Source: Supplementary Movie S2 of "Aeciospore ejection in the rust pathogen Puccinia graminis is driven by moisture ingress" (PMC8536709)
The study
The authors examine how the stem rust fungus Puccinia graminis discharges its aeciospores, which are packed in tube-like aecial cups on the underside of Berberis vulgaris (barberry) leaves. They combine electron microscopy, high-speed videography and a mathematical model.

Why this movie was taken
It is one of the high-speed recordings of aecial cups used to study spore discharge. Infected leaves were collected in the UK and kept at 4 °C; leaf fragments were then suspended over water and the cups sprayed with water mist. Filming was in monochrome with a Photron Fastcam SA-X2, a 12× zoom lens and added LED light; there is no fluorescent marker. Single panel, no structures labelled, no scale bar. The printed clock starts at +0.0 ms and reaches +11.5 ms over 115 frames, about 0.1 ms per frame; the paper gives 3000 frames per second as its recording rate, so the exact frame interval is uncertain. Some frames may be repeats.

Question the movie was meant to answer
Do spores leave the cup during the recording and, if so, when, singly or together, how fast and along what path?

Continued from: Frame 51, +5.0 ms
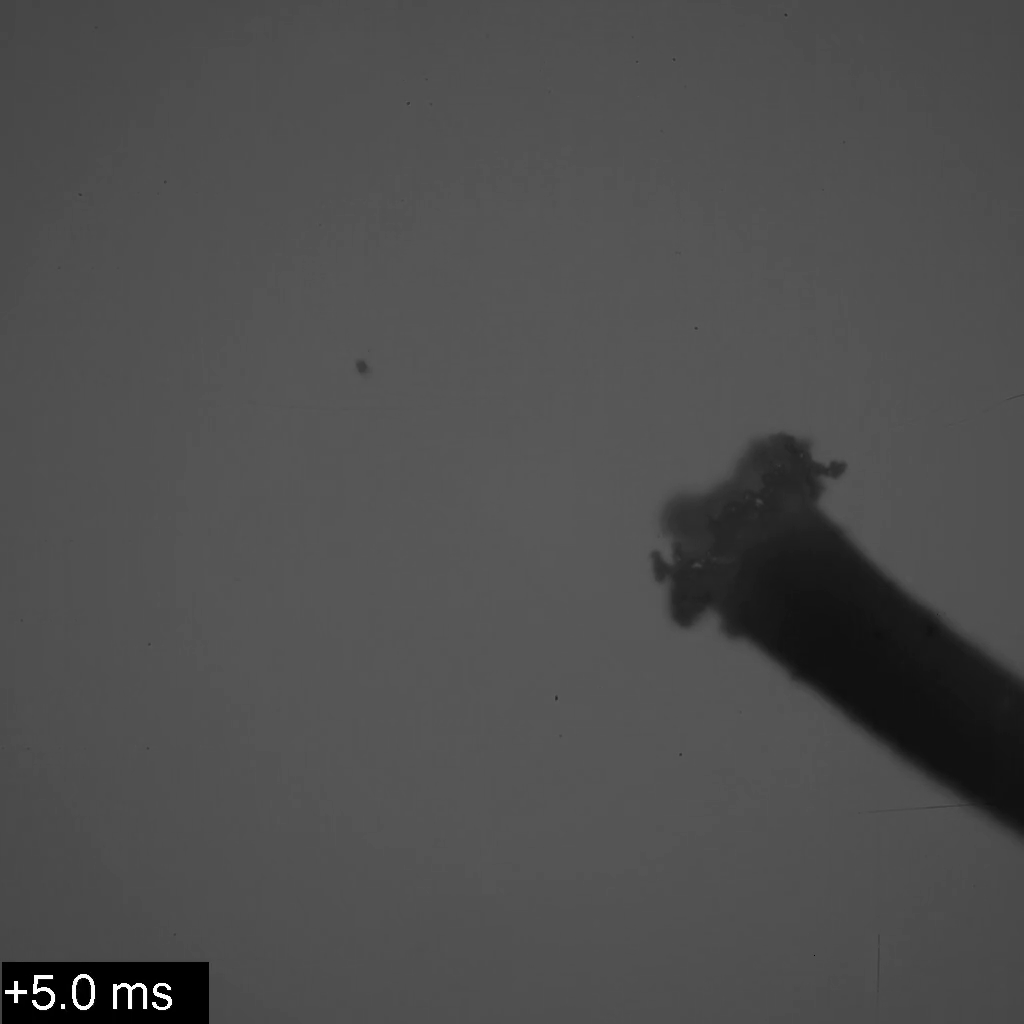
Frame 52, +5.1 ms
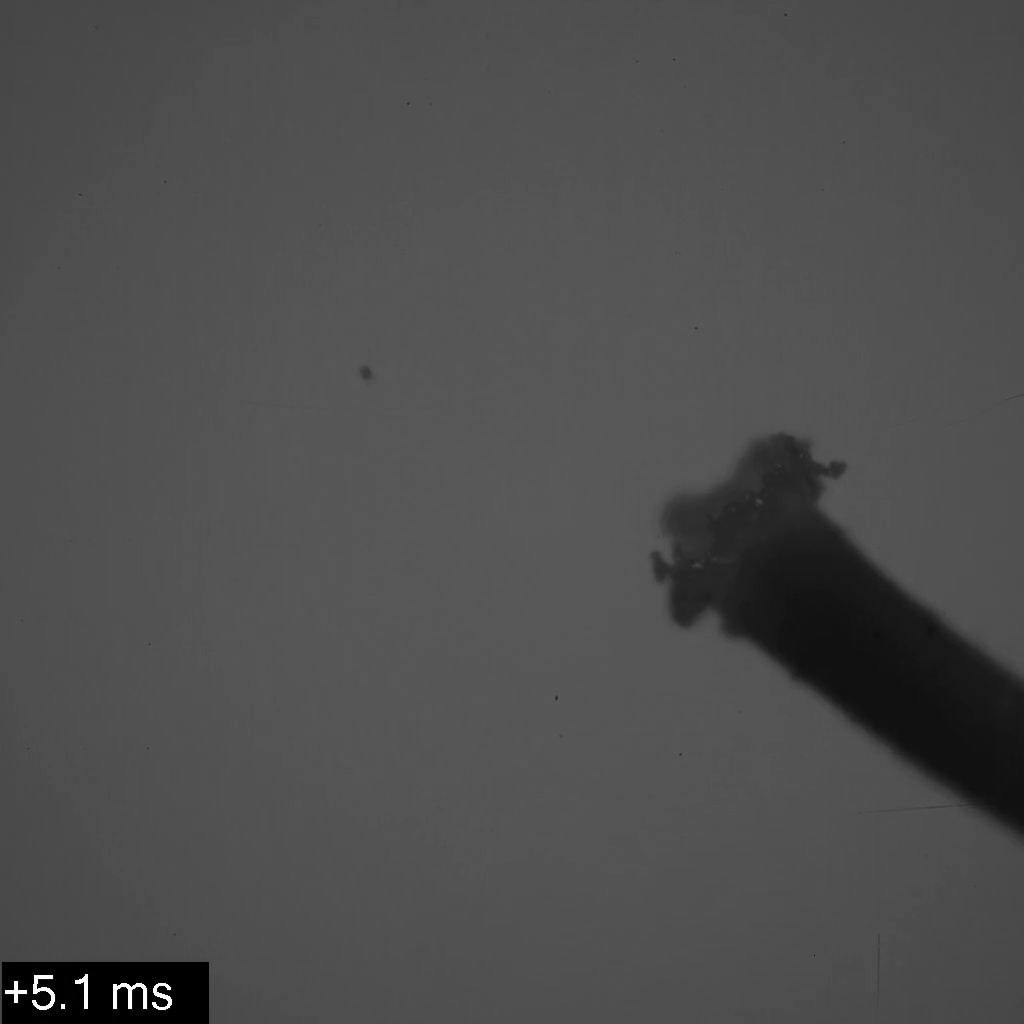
The discharged spore or small clump goes on sinking while the air carries it back toward the cup side, with no clear change in its motion. It falls about half a body width and drifts about a third of a width. Within measurement error, that matches the previous steps, so this weakly supports the idea that weight and drag are close to balance in the local air flow. One more step still cannot establish a constant speed or separate a single spore from a clump.

The cup stays quiet. Its torn peridial rim, clinging lumps and tube wall hold their positions, and no second body separates from the mouth. The first release has therefore not set off a visible chain of launches, which fits strain being released locally among a few spores. Whether the hidden spores are still taking up water, or are spent, cannot be seen.

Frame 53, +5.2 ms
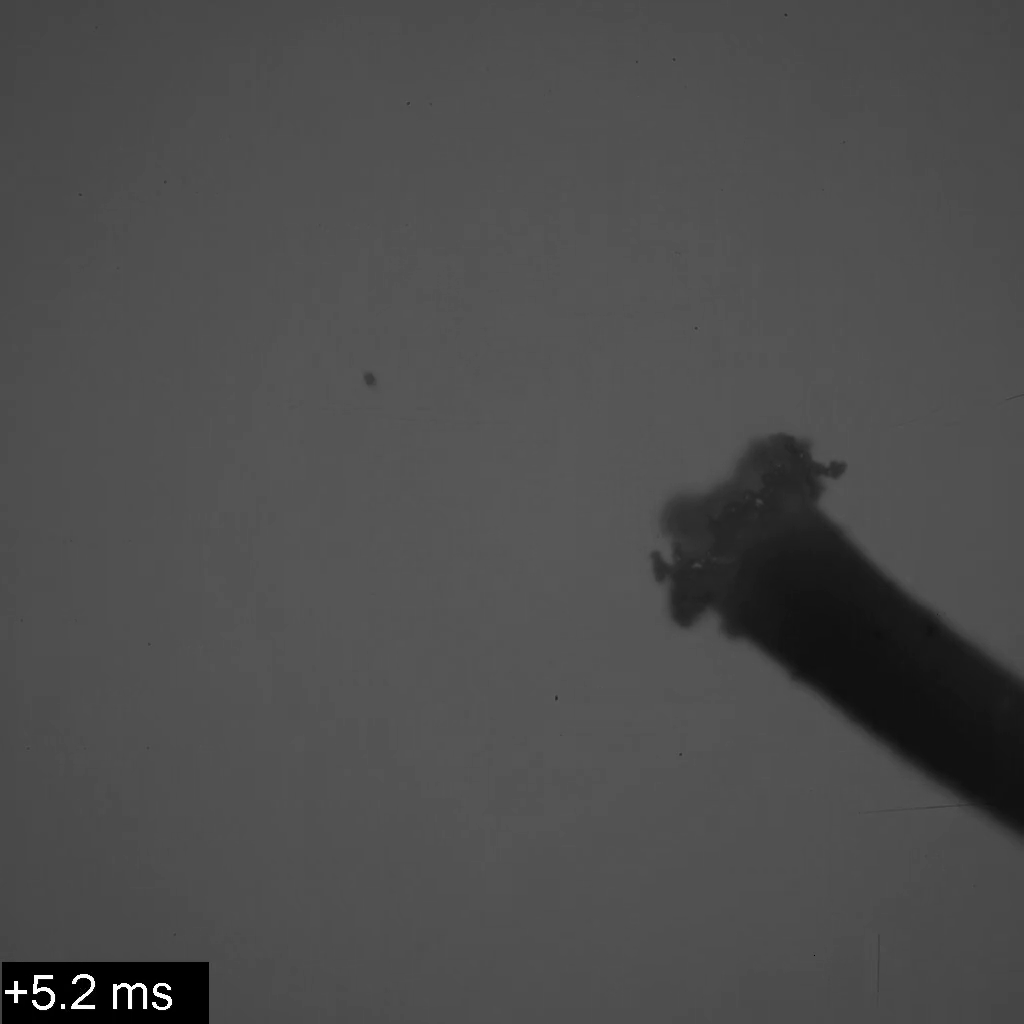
The airborne spore or small clump keeps sinking and drifting back toward the cup side at an essentially unchanged rate. It falls about half a body width and moves sideways about a third of a width, as in the previous step. Several similar steps now make a near-balance between weight, drag and local air flow somewhat more likely. The launch no longer shapes its path: this far from the mouth, the surrounding air largely decides where it goes, which is how a wind-dispersed spore would be expected to behave once clear of the cup.

The aecial cup shows no new discharge. The peridial rim and its clinging lumps stay in place, and nothing separates from the mouth. Any further swelling of the packed spores is hidden by the opaque wall and would probably be too slow to show in one frame, so this pause cannot distinguish a recharging cup from a spent one.

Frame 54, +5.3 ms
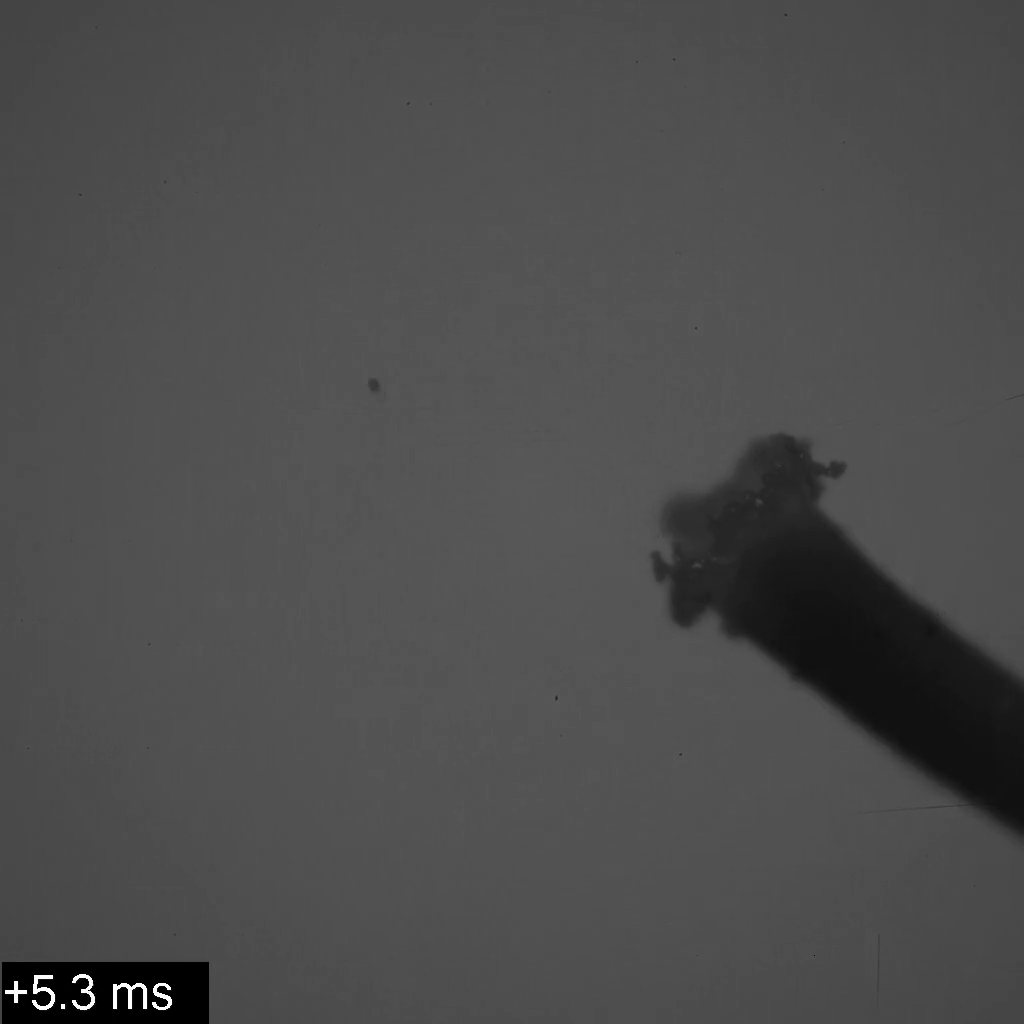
The airborne spore or small clump keeps sinking and drifting back toward the cup side at the same rate, so nothing new is acting on it. It again falls about half a body width and moves sideways about a third. This adds one more step to the case that its weight and drag are nearly balanced within a gently moving air parcel, but it does not separate a lone aeciospore from a few stuck together. Its slightly oblong outline still lies roughly along the path, so blur remains as good an explanation as true shape.

The cup releases nothing further: the torn peridial rim and the lumps clinging to it do not shift. Those lumps are also not being shaken loose by the air that carries the free body, so they are probably held by wall attachment or water films, or the current at the mouth is weaker.

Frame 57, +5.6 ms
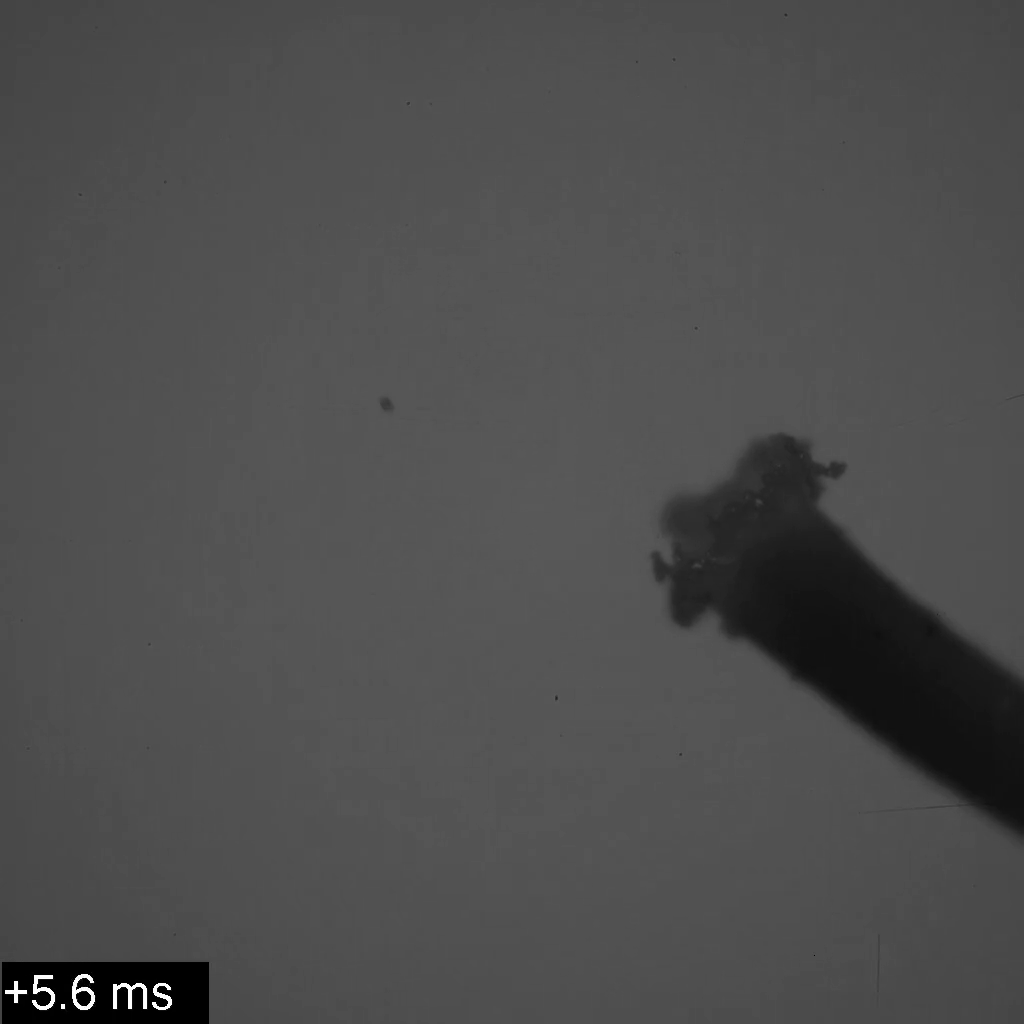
The airborne spore or small clump now moves almost as a passenger of the local air, sinking and drifting back toward the cup side. It falls about one and a half body widths and shifts about one width sideways, in three nearly equal steps.

The rate is only about 5% above that at +5.0 ms, so near-balance is better supported. That 0.6 ms is only about half the drag decay time estimated for this body, however, so it is probably still closing the last small gap to the velocity of the air around it. If it is 18 µm wide, it falls at about 0.09 m/s on the printed clock, several times a single spore's expected settling speed. A downward air current would then supply most of the descent, whether the body is one spore or a small clump; even at 3000 frames per second it would fall at nearly 0.03 m/s, faster than one spore should.

The peridial rim and its clinging lumps stay still, and no second body leaves the mouth.

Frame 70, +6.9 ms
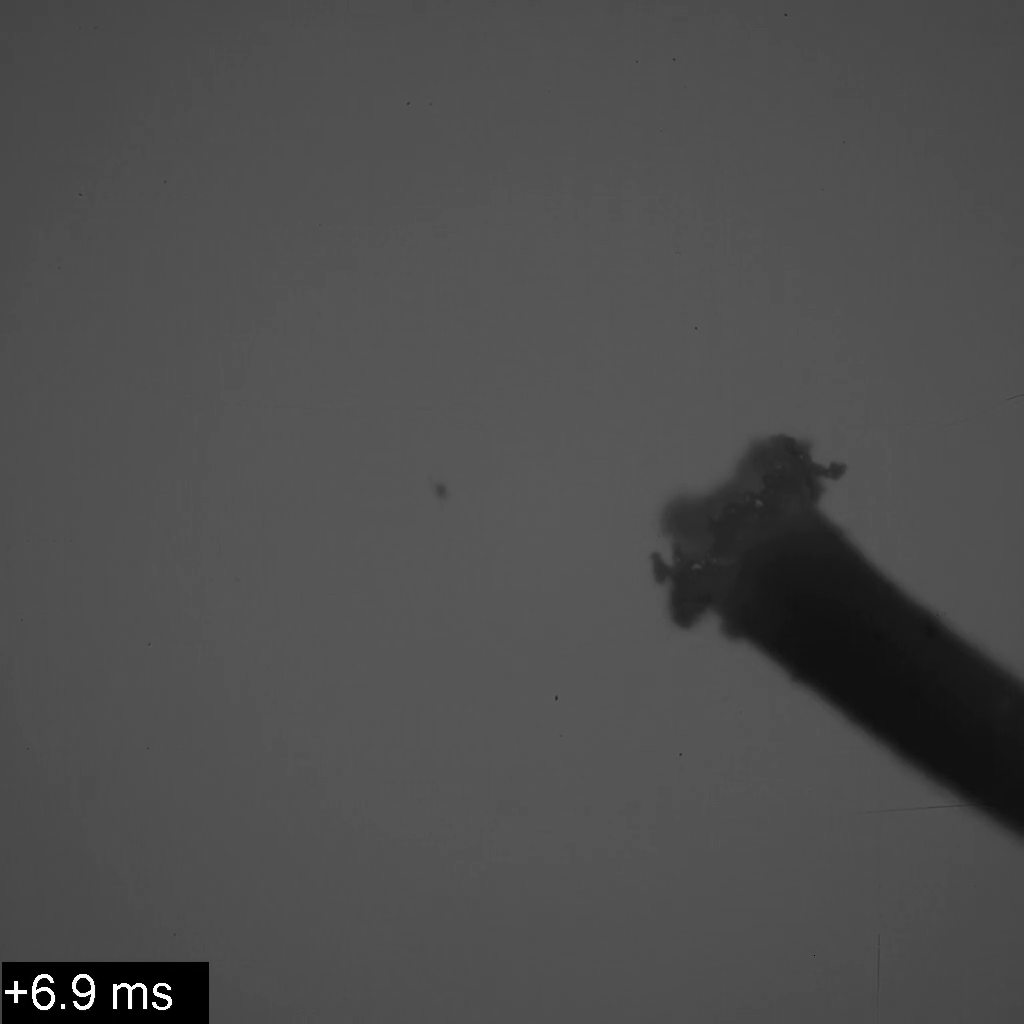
The airborne spore or small clump is being carried at a nearly constant velocity by a smoothly moving patch of air. It falls between six and seven body widths and drifts about four back toward the cup side, along an almost straight path. Its speed creeps up by only about 5%. This near-steady motion has now lasted since +5.0 ms, almost twice the drag decay time, so the body should by now be following the air closely, and a slow rise in speed probably reflects the air itself.

If it is 18 µm wide, it falls at about 0.09 m/s on the printed clock, far above a single spore's expected settling speed of about 0.01 m/s, so a downdraught is doing most of the carrying. At 3000 frames per second it would be about 0.03 m/s, and a clump could contribute more. The body looks fainter and less regular at the end; it may be leaving the focal plane or turning, so its outline cannot give a spore count.

On this course it would pass below the mouth rather than re-enter it. The peridial rim and its clinging lumps keep their shape, and no second discharge is visible.

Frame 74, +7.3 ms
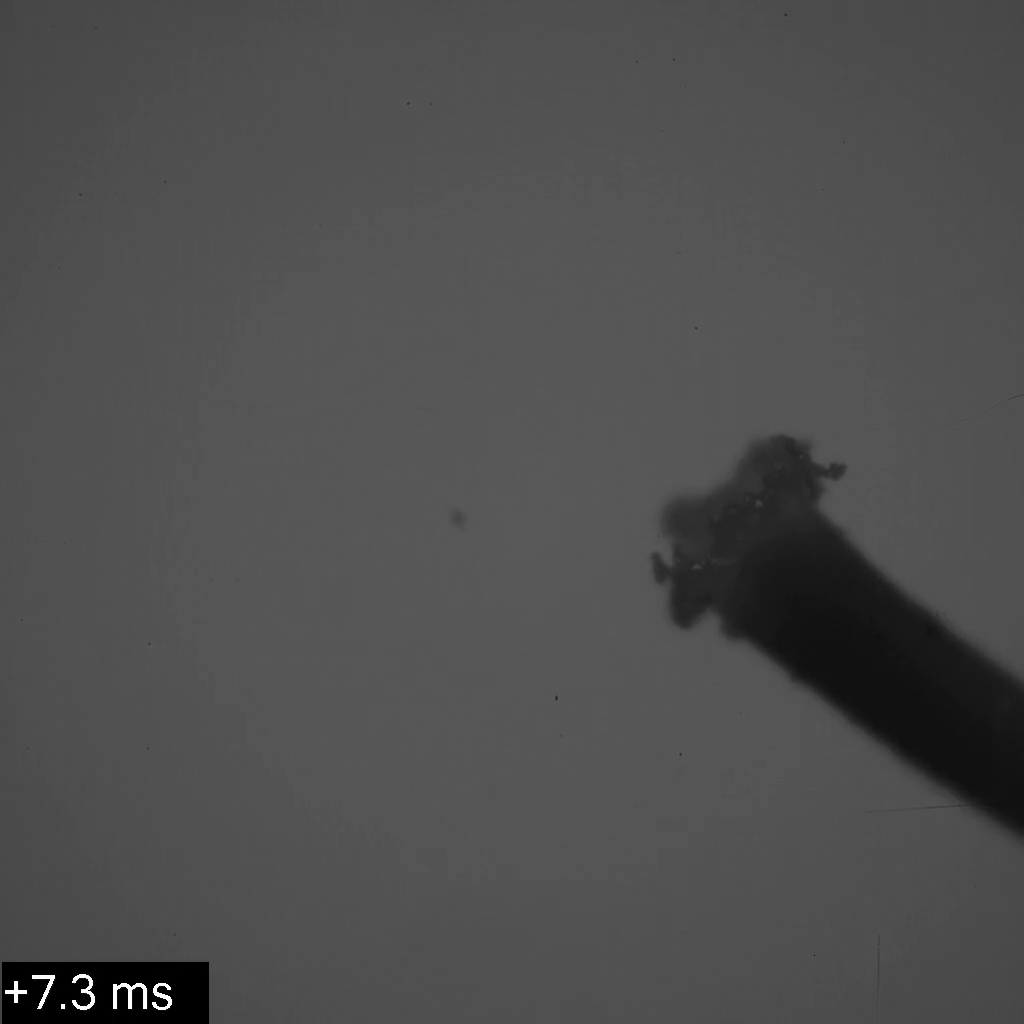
The airborne spore or small clump is still a passenger of the local air, sinking and drifting back toward the cup side without acceleration. It falls about two body widths and moves sideways a little over one, the same rates as before, so neither its weight nor any remaining launch momentum is changing its motion.

The body does change in appearance, growing steadily paler and softer-edged. A single spore or clump should not thin out this fast in air, so it is probably leaving the focal plane; an evaporating droplet would be expected to shrink while staying sharp. The air is therefore probably also carrying it toward or away from the camera. That makes my speeds in-plane minimums, and blur now hides whether it is one spore or several.

The torn peridial rim and its clinging lumps hold still, and nothing follows the first release.

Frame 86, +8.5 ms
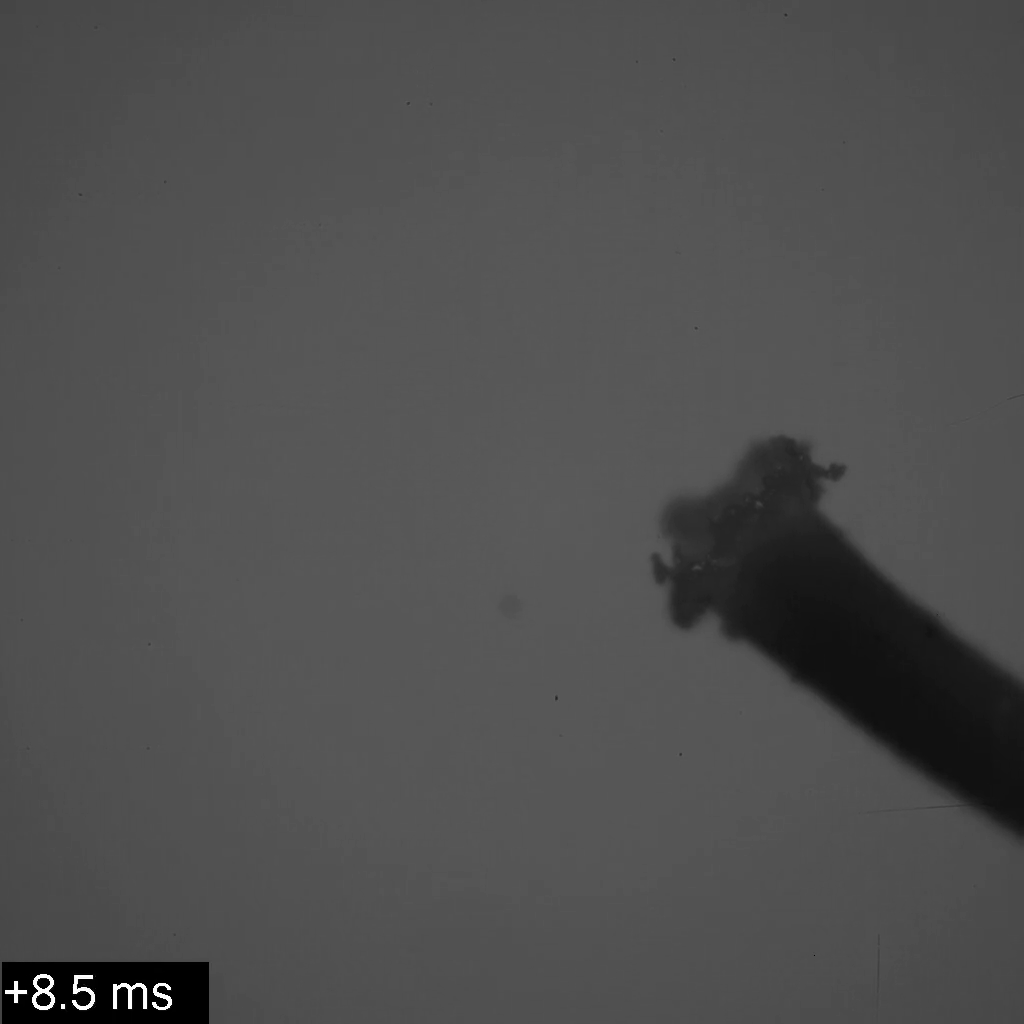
The airborne spore or small clump is still being carried by smoothly moving air. It sinks between six and seven of its in-focus widths and drifts about four toward the cup side along a straight line. Its motion is steady but not quite constant: it now moves about a tenth faster than near +5.3 ms. Several drag times have passed since launch, so nothing of the launch should survive in its motion, and the slow gain probably comes from the air current.

The body keeps fading while its disc grows broader. That strengthens the case for movement out of the focal plane and weakens the case for an evaporating droplet, which should shrink. Its spread outline no longer measures spore size or number.

It is now nearly level with the lower lip of the mouth and on course to pass beneath the tube. Aecia normally hang under barberry leaves, so similar sinking would probably carry a spore clear of the plant; the push need only free it from the cup.

The peridial rim keeps its shape, and no second release is visible.

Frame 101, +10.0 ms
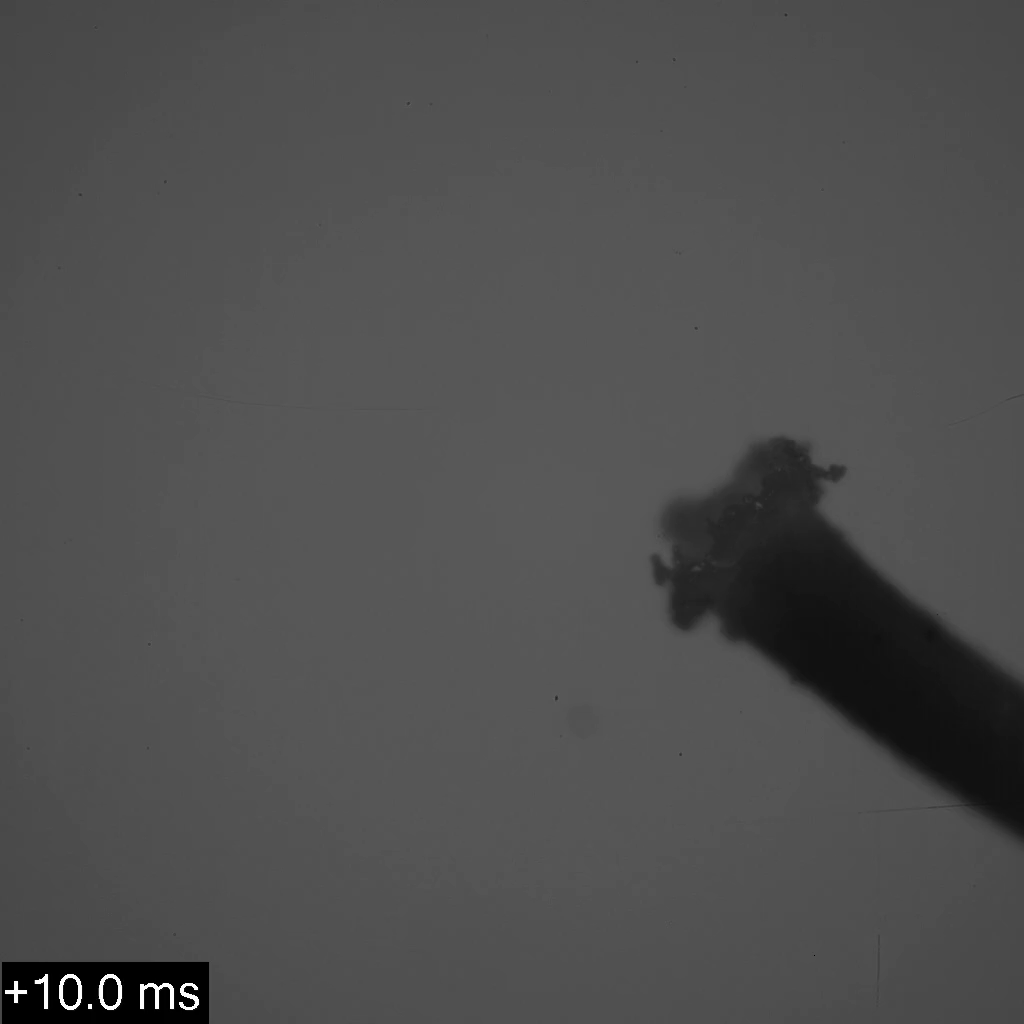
The airborne spore or small clump has cleared the cup and is still carried by smoothly moving air. It sinks nearly nine of its in-focus widths and drifts between five and six toward the cup side, about a fifth faster than near +5.3 ms, so the current around it has probably strengthened slightly or it has moved into faster air. It now lies below the lower lip of the mouth, and its path falls more steeply than the tube slopes, so it should miss the peridium.

The gain in speed is gradual and the path stays almost straight, with no bend toward the tube, so a strong electrostatic attraction to the cup is unlikely; at several widths from the wall a weak one could not be seen. Because the body keeps spreading into a paler disc, it is probably still leaving the focal plane, so its true distance from the wall may be larger than it appears.

The torn rim and clinging lumps keep their shape, but the whole cup has slipped down by about a quarter of a body width since about +5.3 ms, perhaps moved by the same air or by the weight of water. With no second body leaving the mouth, the visible discharge is still one isolated event.

